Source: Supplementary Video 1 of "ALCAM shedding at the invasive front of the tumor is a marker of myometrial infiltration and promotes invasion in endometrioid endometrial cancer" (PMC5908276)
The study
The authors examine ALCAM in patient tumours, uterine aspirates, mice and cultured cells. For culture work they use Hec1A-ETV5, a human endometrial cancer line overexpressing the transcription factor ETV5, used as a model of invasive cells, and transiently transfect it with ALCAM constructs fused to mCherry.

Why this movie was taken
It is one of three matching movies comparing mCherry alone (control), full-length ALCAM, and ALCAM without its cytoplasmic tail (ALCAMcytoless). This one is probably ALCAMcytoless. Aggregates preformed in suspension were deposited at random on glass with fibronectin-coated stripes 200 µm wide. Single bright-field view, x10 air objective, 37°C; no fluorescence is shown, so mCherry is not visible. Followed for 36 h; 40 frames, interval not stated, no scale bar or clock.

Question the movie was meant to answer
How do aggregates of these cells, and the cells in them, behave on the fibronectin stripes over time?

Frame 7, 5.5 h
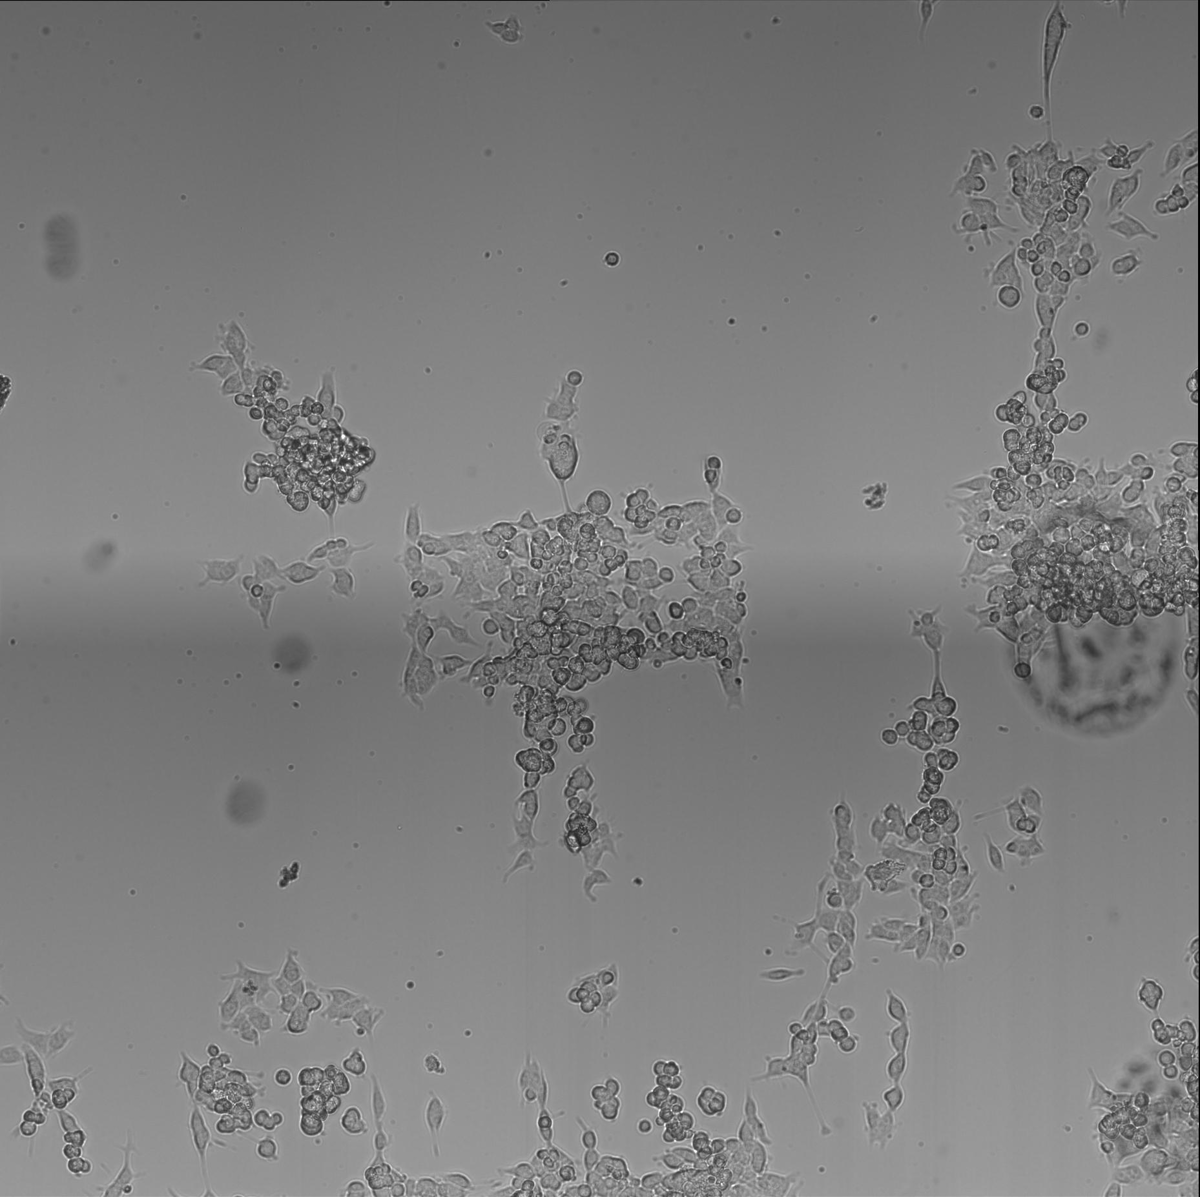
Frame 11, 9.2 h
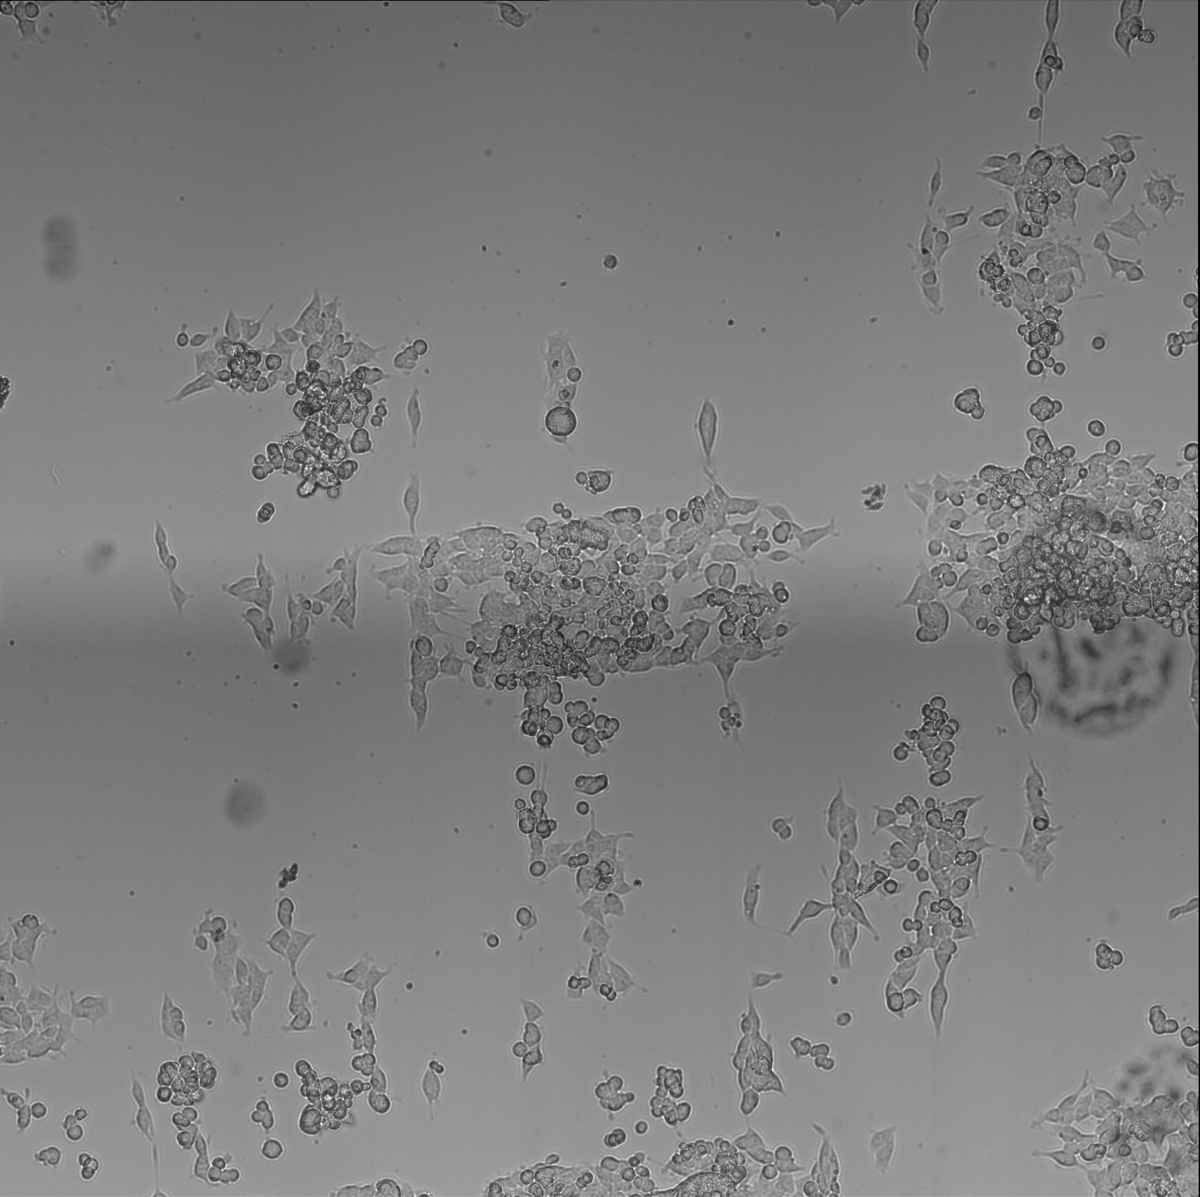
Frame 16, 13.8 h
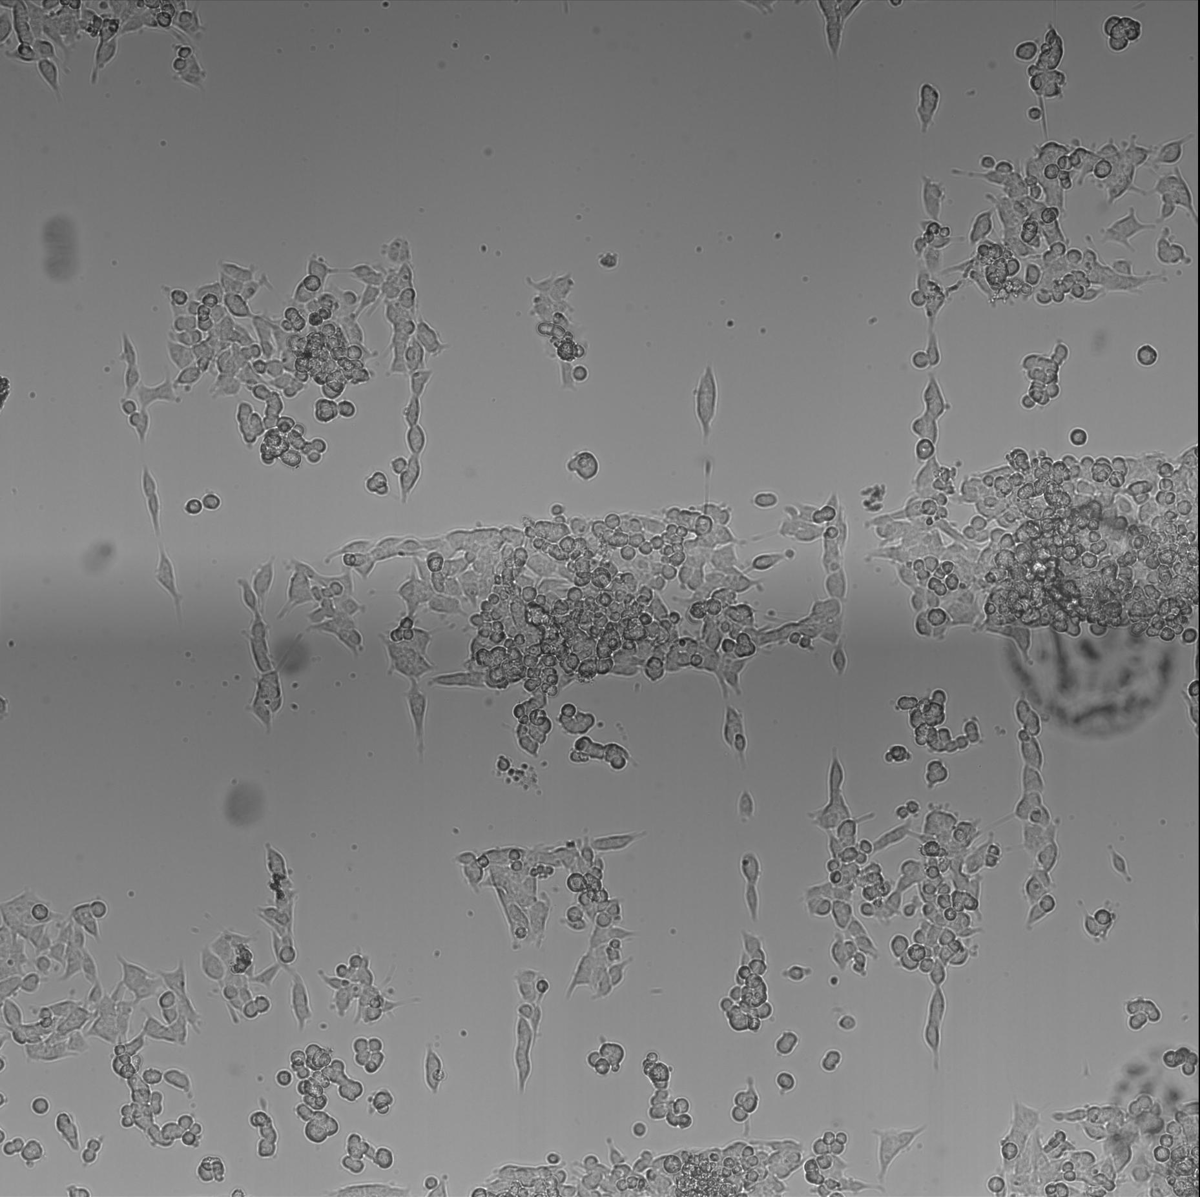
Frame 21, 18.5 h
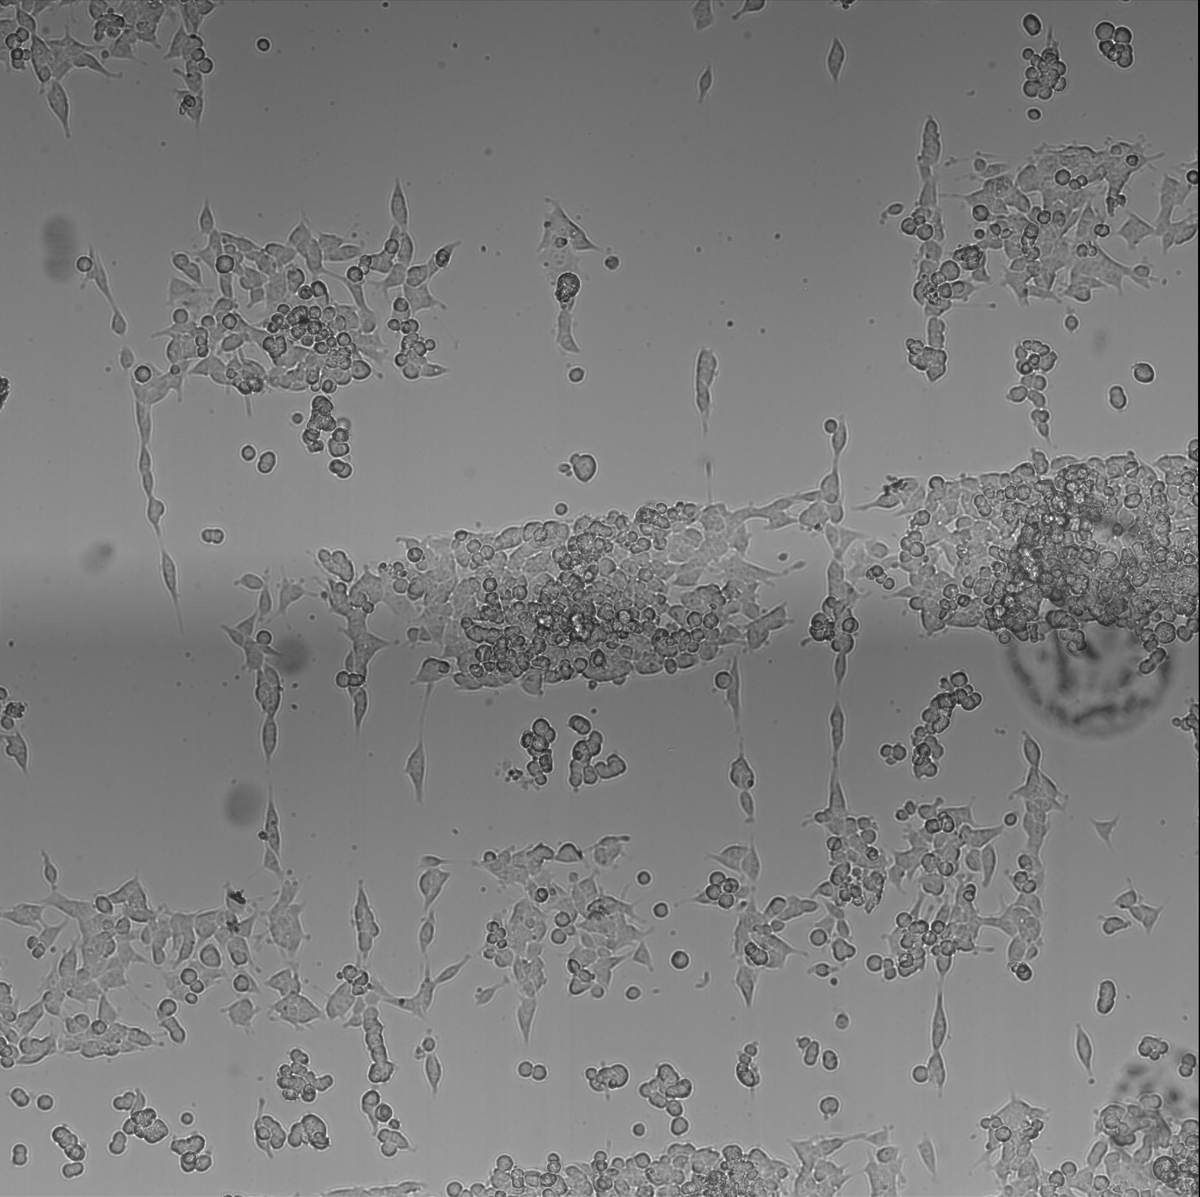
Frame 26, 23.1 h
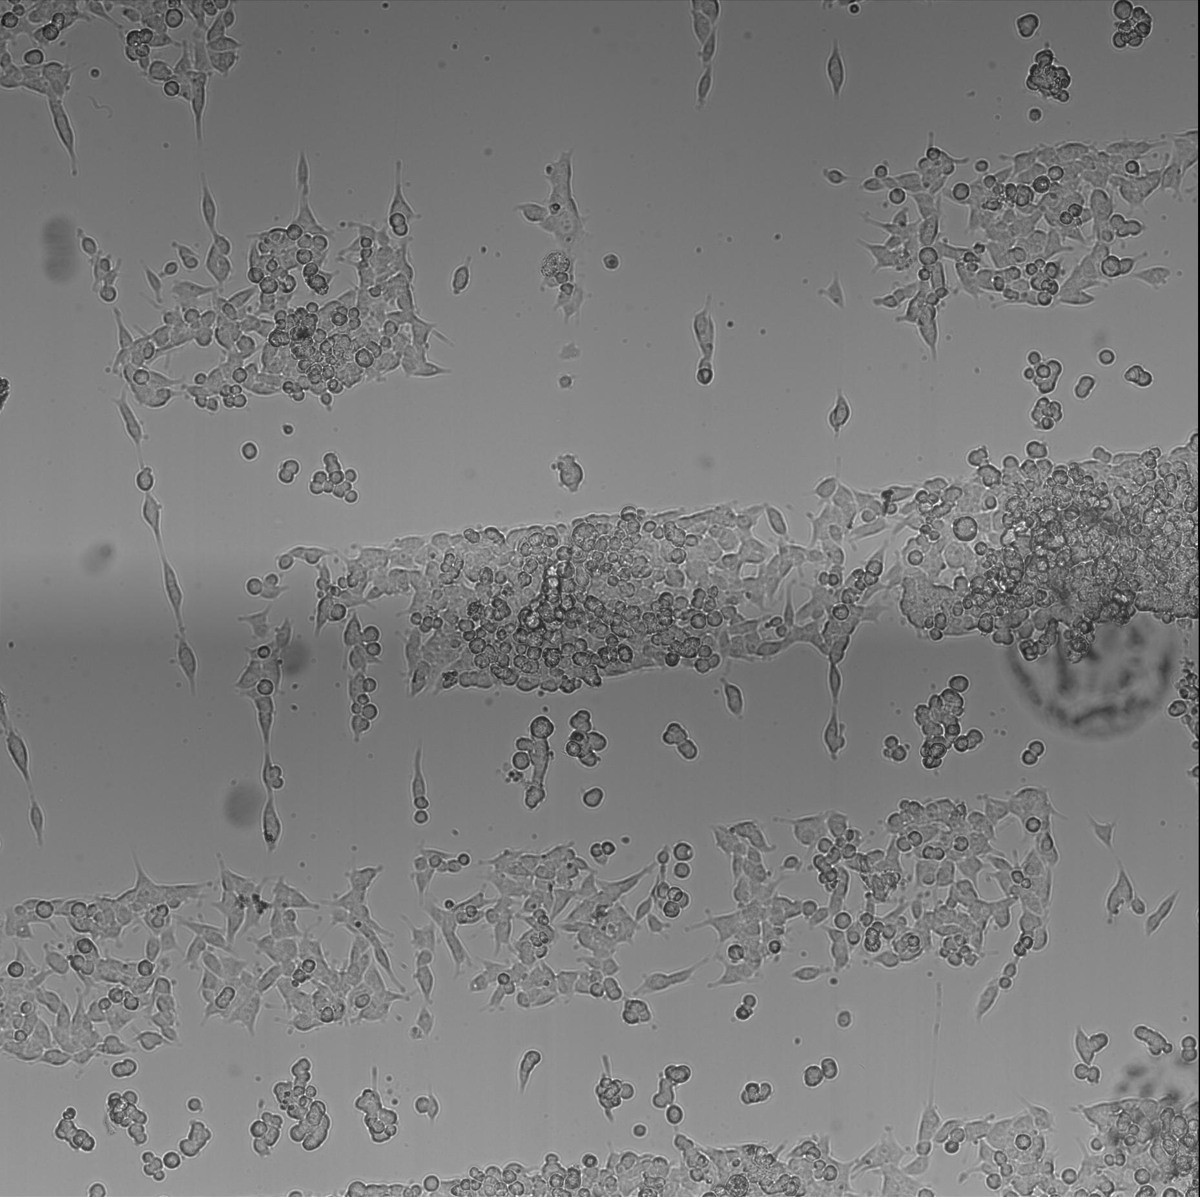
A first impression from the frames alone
Sheet fronts seem to advance in steps from one cross-track to the next. The central right flank holds a straight line at about 3.7 to 5.5 h, then crosses, and a later front includes cells aligned on the next track. The upper-right patch first ends at the line of its long chain (about 12 to 23 h), then moves out to roughly the next line and is straight there by 27.7 to 28.6 h, staying near it to 36 h. Inference: each track may act as a barrier that yields only when crowding or tension behind it is high enough, making advance saltatory. The notes describe pauses but not repeated steps.

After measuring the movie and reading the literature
Spreading cell sheets sometimes pause near substrate lines
As clumps of cancer cells spread along coated stripes, some sheet edges pause near straight lines crossing the stripes, but no more often than chance when the lines are detected automatically, and the idea that each line is a barrier that yields to crowding is untested.

The first thing to say is what failed. If fronts step from line to line, dwells should fall on lines more often than on shifted copies of them. With lines detected automatically from cell chains in the gaps, 9 of 17 dwells do, against 6.2 expected (p=0.16). With lines listed by eye, after I had seen the fronts, it is 11 of 17 (p=0.03). Related tests gave p of about 0.01 for by-eye lines and 0.04-0.37 for automatic ones. Repeated stepping is therefore suggestive, not established. The tests the mechanism needs, of tension, density threshold and designed lines, cannot be run on these files.

What is seen is a set of about ten thin tracks marked by cells, several continuous across the gaps and stripes and irregularly spaced. Drift is negligible. Three of seven fronts dwell on two different lines: the central sheet's left front, the upper-right patch and the lower right group. The upper-right patch also dwells twice off the lines, and the lower stripe's right front rests off-line for about twelve frames. The central right flank, one of the reader's two examples, only slows at its first line.

The barrier idea is neither shown nor excluded. Two of two groups of cells ahead of the sheets stay on their line inside the coated stripe, with no crowd behind, which fits guidance, though one group broadens late. At one front of seven, cells reached the line before the sheet and formed a chain that the sheet later joined. I had thought this general, but a complete count says otherwise: the line fills before the ground behind it in 2 or 3 of 11 crossings, little above the 15-16% expected by chance. Ground ahead of lines does usually fill later, as with any slowing front.

The likeliest account is a patterning flaw on this coverslip that guides some cells, on top of irregular slowing. The nature of the lines is unknown; no optical trace rises above sensor noise. Neither of the two other movies has such lines, so the effect cannot be repeated there.

Figure 4D shows this field as the mCherry control, not ALCAMcytoless. Straight ends and chains are visible there but not discussed in the passages read. The nearest known result, PMC3504005, already shows edges guiding cells and hindering perpendicular sheet advance; only the possible dwell-by-dwell stepping would be new.

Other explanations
1. Ordinary decelerating, irregular spreading coinciding by chance with dense lines, ~35%. For: 9 of 17 vs 6.2 expected (p=0.16), 6-8 of 17 dwells off-line, similar plateau in other3. Against: by-eye p=0.03; fronts lying straight along lines in images.
2. Barrier yielding to crowding or tension (reader), ~8%. For: ground ahead of a line usually fills several frames after the line, and the line usually fills after ground behind (8-9 of 11), as a barrier or any moving front would give. Against: lines conduct cells through gaps; 2 of 2 groups ahead of the sheets stay on lines with no crowd behind. Crowding and tension not measured, so neither shown nor excluded.
3. Imaging artefact (drift, splice, CCD columns), <2%; the cells themselves align.
4. ALCAM-construct effect: Fig. 4D shows this field as the Cherry control; any effect of construct on line-following is not testable.

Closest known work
PMC3504005 (opened), the nearest: silk-film edges guide individual corneal epithelial cells parallel and cut sheet migration efficiency perpendicular 3-fold. Same: lines guide cells and hinder perpendicular sheet advance. Differs: designed topography; no discrete dwell positions in passages read. Left as new: only possible dwell-by-dwell stepping at isolated lines, seen at 3 of 7 fronts and not significant with automatic lines.
PMC7511357 (opened): cells bridge micron-wide gaps between fibronectin stripes with T-plastin; single-cell, much smaller scale.
PMC5394287, PMC4824460, PMC5691206 (abstracts only): contact guidance of single cells; ensembles on micropatterns; aggregate spreading on particle-coated substrate.
No match for stepping between cross-lines in a limited title/abstract search.

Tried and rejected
Capture ahead of the sheet as a general rule: rejected, 2-3 of 11 crossings; my earlier reading that lines often fill before ground behind rested on selected lines and offsets. Central right flank as a clean step: rejected. Optical trace of lines: none above noise. Front tracks after sheets merge are invalid and excluded. Published speed being confounded by lines: not shown; the printed Fig. 4E Cherry field looks free of chains at print resolution.

